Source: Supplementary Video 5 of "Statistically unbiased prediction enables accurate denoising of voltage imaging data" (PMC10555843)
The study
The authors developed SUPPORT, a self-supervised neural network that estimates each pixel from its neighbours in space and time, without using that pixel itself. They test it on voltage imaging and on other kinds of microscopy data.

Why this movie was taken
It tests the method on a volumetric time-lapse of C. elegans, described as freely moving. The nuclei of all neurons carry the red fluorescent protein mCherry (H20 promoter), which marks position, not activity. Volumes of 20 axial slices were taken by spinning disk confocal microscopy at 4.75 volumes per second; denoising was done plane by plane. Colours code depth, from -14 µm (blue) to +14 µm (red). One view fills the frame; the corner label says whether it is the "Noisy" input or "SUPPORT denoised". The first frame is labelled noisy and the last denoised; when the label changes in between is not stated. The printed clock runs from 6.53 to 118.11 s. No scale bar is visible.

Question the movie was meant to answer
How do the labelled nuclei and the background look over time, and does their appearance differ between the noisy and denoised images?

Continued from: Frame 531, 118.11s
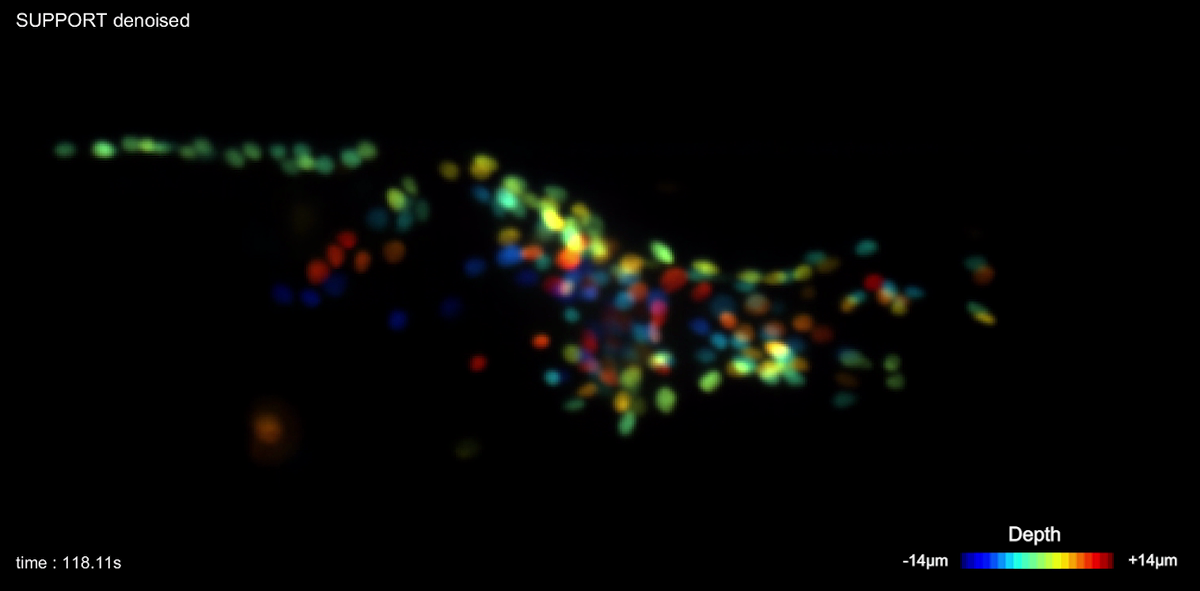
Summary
The worm's nervous system is carried by a soft, pressurised body. mCherry marks mainly neuronal nuclei, so their movement reports tissue deformation, not firing. Over 112 s the worm repeatedly pushes its head out and pulls it back, with little net travel. Some cycles are deep: retraction by about a quarter from 13.5 to 21.9 s and re-extension to 27 s, then retraction to 102.5 s, extension to 104.6 s, retraction to 110.7 s, extension by more than a quarter to 113.7 s and a hold to 116.6 s. Between them run quicker, shallower cycles, including 33.3 to 37.5 s and a lurch of the whole body at 74.5 to 77.5 s. Although described as freely moving, the worm was probably held, unparalysed, in a microfluidic channel, as in an earlier recording with matching settings (PMC4894571).

Longitudinal body wall muscles probably contract to shorten the head, and fluid pressure extends it when they relax. In the deep cycles the visible trunk usually changes length opposite to the head. It can also shorten before the head (49.6 to 52.2 s), with it (109.3 to 110.7 s) or hold its length, and it bends ventrally from about 86 s. Behind the ring, short postures are thicker, as expected at constant volume. Depths hold, so the worm does not roll much.

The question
The movie answers clearly for appearance, but only partly for accuracy. At 6.53 s grey grain covers the background and nearly hides the faintest nuclei. At 118.11 s the background is dark, faint deep nuclei stand out, and gaps between neighbours are clearer. The sweep from about 22 to 34 s and the split view from about 55 to 90 s show both states together. Nuclei keep their depths and continue across boundaries, and bright nuclei keep much the same width. Faint shapes that single noisy frames bury reappear when noisy frames are aligned on the nuclei and averaged, so these at least were recovered, not invented.

Ring haze and depth overlap remain. The fixed split compares different tissue, posture alters separation, display scaling may darken the background, and no clean reference exists.

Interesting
First, lateral nuclei behind the probable nerve ring travel two to several times as far as ventral and dorsal neighbours, and on one side as far as nuclei near the nose. They may slide past a better anchored body wall: hemidesmosomes tie dorsal and ventral epidermis, above the muscles, to the cuticle, but are absent from lateral epidermis (PMC10010689). The left-right difference suggests some sideways bend as well. I am confident of the uneven motion, less of its cause. Labelling pharynx, cuticle and identified neurons together, then tracking them in three dimensions, would test it.

Second, dorsal ring nuclei elongate in long postures and round up in short ones, following head length rather than speed. They probably bear reversible tissue strain; I am fairly sure this is not motion blur. Imposed stretch in paralysed worms, with lamin mutants for comparison, would test it.

Third, the deepest retractions all fall before 50 s or after 100 s. The matching recording applied a fall in salt from 50 to 100 s (PMC4894571). If this is that recording, the stimulus may have quietened head withdrawal, but one animal cannot show it. Repeats with and without the step, with calcium imaging of head and trunk muscle, would test this and whether fluid transfer or separate neural control couples head and trunk.

